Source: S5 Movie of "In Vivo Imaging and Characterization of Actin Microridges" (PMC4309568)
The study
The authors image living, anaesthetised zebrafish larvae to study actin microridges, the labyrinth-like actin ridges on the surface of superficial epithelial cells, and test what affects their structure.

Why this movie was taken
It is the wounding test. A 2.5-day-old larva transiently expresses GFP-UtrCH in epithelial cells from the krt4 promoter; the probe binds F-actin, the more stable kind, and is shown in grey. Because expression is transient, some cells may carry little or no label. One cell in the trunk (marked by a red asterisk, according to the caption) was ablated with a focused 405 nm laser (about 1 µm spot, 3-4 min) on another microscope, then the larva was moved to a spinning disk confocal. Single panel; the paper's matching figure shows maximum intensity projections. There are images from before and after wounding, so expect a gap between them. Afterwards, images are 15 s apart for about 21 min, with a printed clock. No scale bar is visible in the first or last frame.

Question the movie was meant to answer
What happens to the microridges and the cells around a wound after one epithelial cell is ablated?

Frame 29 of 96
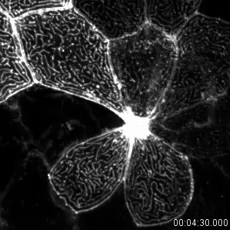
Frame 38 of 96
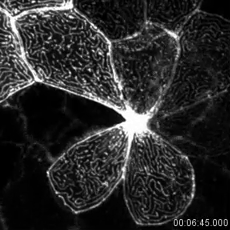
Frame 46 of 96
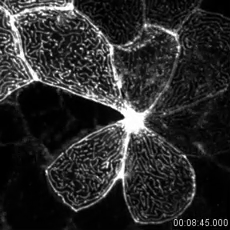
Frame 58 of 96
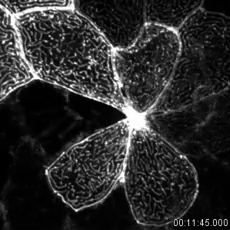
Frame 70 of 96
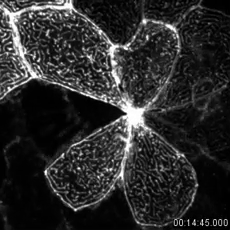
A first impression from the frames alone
The cell that lost its ridges folds its far border inward and gets smaller after closure. Seen: the far border goes from a convex peak to a deep notch between about 4 and 15 minutes, so the outline becomes heart-shaped; by eye the cell loses roughly a fifth of its area compared with 0:00. Other labelled neighbours do not do this. Established: in other work on zebrafish periderm, apical contraction helps pegs join into ridges. Inference: this cell shrinks without regaining ridges, which is unexpected if contraction alone builds them. It may lack intact cortex or membrane supply, or the adjoining cell may be pushing in or sliding over it.

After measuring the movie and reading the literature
One wound neighbour shrinks lopsidedly after closure
In one film, after a single skin cell was killed and the hole closed, one of four measurable neighbours lost a further 10-14% of its outline area as one of its sides shortened by a fifth and a far corner moved towards the wound, and its far edge bowed inward for some minutes and then straightened again.

First, what could not be tested: no other opened movie has a wound, there is no 3D view and no myosin or tension measurement. This is one cell in one film, so the cause is open.

A single superficial skin cell was killed by laser in a zebrafish larva and its neighbours closed the hole. The first reader saw the upper central neighbour, poor in ridges after wounding, turn heart-shaped and smaller.

The shrinkage is seen. From closure (frame 25) to frame 63 its outline falls from 4484 to 3864 px²; another tracing gives about 10%. The loss from 0:00 is near 21%, but its early part is measured against an open, saturated ring. It is 1 of 4 traceable neighbours to shrink: two hold their area and the lower right gains about 15%, with single frames straying by several percent.

The notch is smaller and briefer than described. Only the left half of the far border bows in, it was slightly concave at the start, and its depth goes from 4.5 to 8.7 px near 13 min and returns to 4.4 px. It contributes little of the area loss.

The larger change lies elsewhere. Of 4 measured radial borders, only the one shared with the upper-left cell shortens, by 21%. Its outer corner moves toward the wound under five choices of reference, the border beyond is stretched by 19%, and this shortening precedes the bow by about a minute in all 18 tracking repeats. Those repeats test the tracking, not the biology. Moving that corner accounts for the largest share of polygon loss. The simplest reading is that the bow follows a dragged corner.

Several measurements restrain this. The short border brightens only as much as crowding predicts, while the bowed border brightens more. The wound point and the far-right corner shift alike, which suggests tissue shear or tilt and made me drop the claim that the star is pulled toward this cell. Other spans of the cell also shrink slightly. Injury remains possible: the cell had many ridges before wounding and few after, and dying periderm cells elsewhere lose ridges as they shrink. That missing ridge recovery is surprising rests on a paper I could not open.

Fig 3C shows the end shape, unmarked and unmeasured; Fig 2 and S1 Fig show no wound. Wound-associated junction shrinkage is known in fly embryos. What remains is one uneven, post-closure case in fish skin.

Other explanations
1. Outer neighbour pushes in or slides over: about 12%. For: border concave seen from this cell; dotted inner line parallel to it; L-T brightens most. Against: does not by itself explain L-S shortening first or a-L stretching. Outer cell cropped, its area untested.

2. Tilt or projected area only: about 18%. For: maximum projection, no z data; dotted inner line; R, S and later all four points shift together. Against: borders of one cell change differently, and three other cells do not lose area.

3. Injured or dying cell slowly shrinking: about 15% as contributor, compatible with the main reading. For: weighted ridge length 90 px in a small box before wounding, 17 px after; in zebrafish periderm ridges vanish rapidly as a pyroptotic cell starts shrinking (PMC10328535). Against: brightness fell 45.2 to 34.5, no more than in upper left (69.0 to 47.2); still intact at 21 min, shrinkage levels off.

4. Tracing or drift artefact: below 5% (sd 11-31 px² from frame 25 to 63 at the quoted frames, against a loss near 600 px²).

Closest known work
Nearest opened: PMC3994776 (keyword passages), Drosophila embryo wounds: junctions between cells at and behind the edge shrink through myosin pulses, giving rosettes and intercalation; they shrink perpendicular to the pull. Same: cell-cell junction shrinkage near a wound. Left as new: a radial border shortening after closure, in one zebrafish periderm cell, without a shown neighbour exchange or myosin.

PMC10328535 (opened): zebrafish periderm closes over dying cells, actin builds at the contact, pyroptotic cells lose ridges as they shrink; no lopsided shrinkage of a survivor in passages read.

PMC12731943 (opened): model and fly data on lasting wound-edge cell shape.

PMC5735930 (opened): Clytia purse-string closure leaves wedge-shaped rosette cells.

PMC10238495 (opened): microridge mechanics, cites van Loon 2020 on cortical contraction. That paper unread: an id I guessed was not in the open collection.

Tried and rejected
Claim that the star is pulled toward this cell: dropped, since R and S shift alike. L-T arc length as a buckling test: too noisy (45 to 42 px against chord 44 to 41). First automatic areas with hand-placed wound edge replaced. Lower-left trace failed at some frames in a check, repeated in a check. Skeleton ridge length varies too much between frames for a trend. S4 division movie: cells reshaped by cytokinesis, not comparable; S2 and S3 show too little outline.

